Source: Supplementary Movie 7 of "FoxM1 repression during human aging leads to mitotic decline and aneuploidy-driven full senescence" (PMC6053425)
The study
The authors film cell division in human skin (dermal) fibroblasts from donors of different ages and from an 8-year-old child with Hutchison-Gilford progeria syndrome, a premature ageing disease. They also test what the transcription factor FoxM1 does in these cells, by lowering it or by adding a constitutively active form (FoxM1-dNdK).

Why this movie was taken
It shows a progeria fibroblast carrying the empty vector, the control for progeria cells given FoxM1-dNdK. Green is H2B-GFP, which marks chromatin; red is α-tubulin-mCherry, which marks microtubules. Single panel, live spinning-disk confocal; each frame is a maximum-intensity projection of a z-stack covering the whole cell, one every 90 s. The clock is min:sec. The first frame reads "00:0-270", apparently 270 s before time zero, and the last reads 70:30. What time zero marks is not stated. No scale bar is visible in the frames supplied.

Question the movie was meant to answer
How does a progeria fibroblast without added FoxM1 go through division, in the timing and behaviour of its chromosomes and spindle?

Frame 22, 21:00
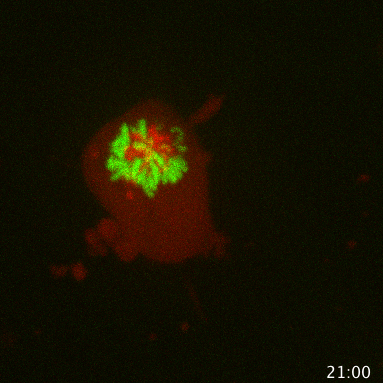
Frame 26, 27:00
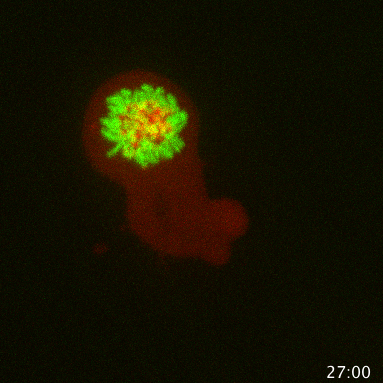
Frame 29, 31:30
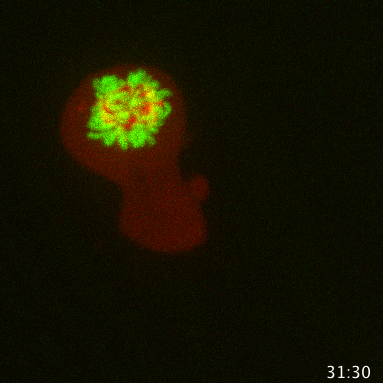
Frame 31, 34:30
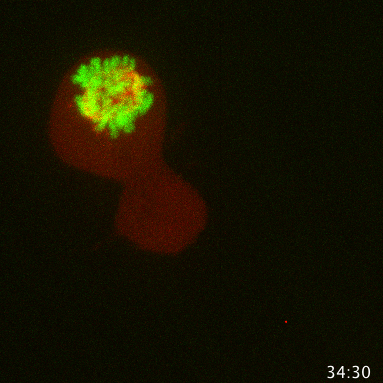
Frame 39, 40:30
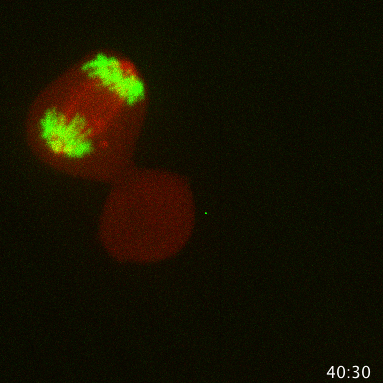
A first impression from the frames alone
A waist partitions off a large chromosome-free lobe before anaphase, outside the spindle midzone. Frames: the cell elongates from about 21:00, has a waist by 27:00, and the neck narrows strongly from 31:30 to 36:00 while the rosette is still undivided. The true furrow appears later (43:30) between the chromatid sets, at a different place. Knowledge: furrows are normally positioned by the anaphase midzone and follow the fall in Cdk1 activity; polar contractile instabilities occur when cortical tension is unbalanced or the spindle is off-centre. Inference: a cortical instability or ectopic contractile zone formed under high Cdk1, perhaps because the spindle sat against the opposite cortex, or because one part stayed adherent while the rest contracted. Whether progeria or low FoxM1 favours it is unknown from one cell.

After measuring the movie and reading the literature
Dividing cell narrows around chromosome-free lobe before anaphase
Before its chromosomes separated, one progeria skin cell narrowed at a waist that set apart a large chromosome-free lobe; it then divided at a different place, and one daughter took the lobe back.

What cannot be settled comes first: this is one cell, with no contractile or adhesion marker and no side view. The shape change is seen; its cause and any link to progeria or FoxM1 are untested.

The observation is correct. Between about 25:30 and 36:00 the fibroblast changes from a leaning round cell into two rounded bodies joined by a waist, one holding the spindle and the other no chromosomes. The outer neck narrows from 87 px at 27:00 to 48 px at 36:00, before the frame labelled anaphase at 37:30. The ordinary furrow forms between the chromatid sets at 42:00-43:30, elsewhere and on another axis.

Above haze, the first neck then shrinks to 6 px at 46:30 and 1 px at 48:00-49:30, and reopens to 77 px by 54:00. A lower threshold gives a wider, non-monotonic neck, so near-closure is less secure than the early narrowing. The lobe spreads and merges with the lower-left daughter.

Depth matters. Integrated H2B signal falls from 926k to 213k by frame 16 and doubles between frames 24 and 25, as off-cell fibres vanish. The chromosomes had evidently left the sampled depth and the stack was probably moved upward, so part of the neck may lie below it later. The authors say one pole was often outside the z-stacks in mispositioned cells.

I favour uneven detachment (about 55%). Over 27:00-37:30 the lobe centre moves about 16 px and the spindle body about 48 px, and the lobe ends near the earlier cell centre. An active ectopic contractile zone remains possible (about 30%), because the lobe rounds up and the waist narrows steadily. Against simple mispositioning, Movie 4's mispositioned cell and Movie 5's off-centre spindle make no such lobe.

None of five other movies shows it: one young, three aged and one progeria + FoxM1-dNdK cell. The outline measure agrees in three, has a one-frame hit in Movie 4, probably its tail, and failed in the young cell.

The paper captions this movie as spindle mispositioning. Supplementary Fig. 9a shows the extension at 24:00 and a cropped lobe at 39:00 and 52:30, without comment. The nearest opened papers report drug-induced prometaphase deformation (PMC12750452) and fibre severing with tilted spindles and uneven re-spreading (PMC7614879). What remains new is one undrugged cell with an early waist that reopens: real and unusual, but a single case of a known kind.

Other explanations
1. Active ectopic contractile zone or cortical instability before anaphase (first reader), about 30%. For: steady narrowing before chromatid separation, away from the midzone; rounded lobe; near-closure during true cytokinesis, then reopening. Against: no contractile marker; stretching between an anchored and a lifted part could narrow the bridge too; narrowing pauses at 36:00-37:30; near-closure is threshold-dependent. High Cdk1 is inferred only from unseparated chromosomes.
2. Giant bleb or extruded lobe, about 7%. Against: the lobe sits near the earlier cell centre and the spindle body moves away.
3. Unrelated neighbour, about 3%. Against: continuous with the mother at 21:00-37:30, lobe red 60-63, no nucleus, later merges.
4. Projection or refocus artefact, about 5%. The refocus between frames 24 and 25 may make the shape look more abrupt, but the outline is already elongated at 22:30-24:00 and narrows for 8 frames afterwards with fairly stable chromatin signal.
5. Effect of progeria or low FoxM1 (add-on): cannot tell; one cell.

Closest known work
Nearest opened: PMC12750452 (matching passages). Inhibiting Aurora B and astral microtubules together makes RPE1 and some cancer cells deform and bleb in prometaphase, with uneven myosin II. Same: loss of round shape before anaphase. Differs: two drugs; continuous deformation; no stable single waist or reabsorbed lobe in the passages read.
PMC7614879 (opened, matching passages): oncogenic Ras severs retraction fibres, misorients spindles and gives asymmetric daughter re-spreading. Same: tilted spindle, unequal re-spreading. Differs: epithelial cells; no pre-anaphase waist in the passages read.
PMC6053425 (opened): the source.
Abstracts only: PMC3763371 (Ect2 in mitotic rounding); PMC8490981 (isotropic metaphase cortex polarises at mitotic exit).
From memory, not tested: polar contractile oscillations in cytokinesis (Sedzinski and colleagues, 2011), not returned by a check.
Left as new: one undrugged primary cell in which a pre-anaphase waist narrows and reopens and the lobe rejoins one daughter.

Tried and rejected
Paused repeats: frames 4-8 and 33-37. Two-way watershed mislabels some frames after 43:30 when three bodies are present; those lobe areas are not used. Red >26 outline shows the late neck widening at 43:30-45:00, and red >42 is non-monotonic at 37:30-39:00; both reported. My earlier comparison of lobe and spindle-body travel used different time windows (24 against 115 px); replaced by the same window, 16 against 48 px. Volume and height cannot be measured from maximum projections. Outline measure failed on Movie 1. Tests that would decide cause but cannot be run here: myosin II, anillin or RhoA imaging, side views, ROCK inhibition, blind scoring of more progeria and control cells.

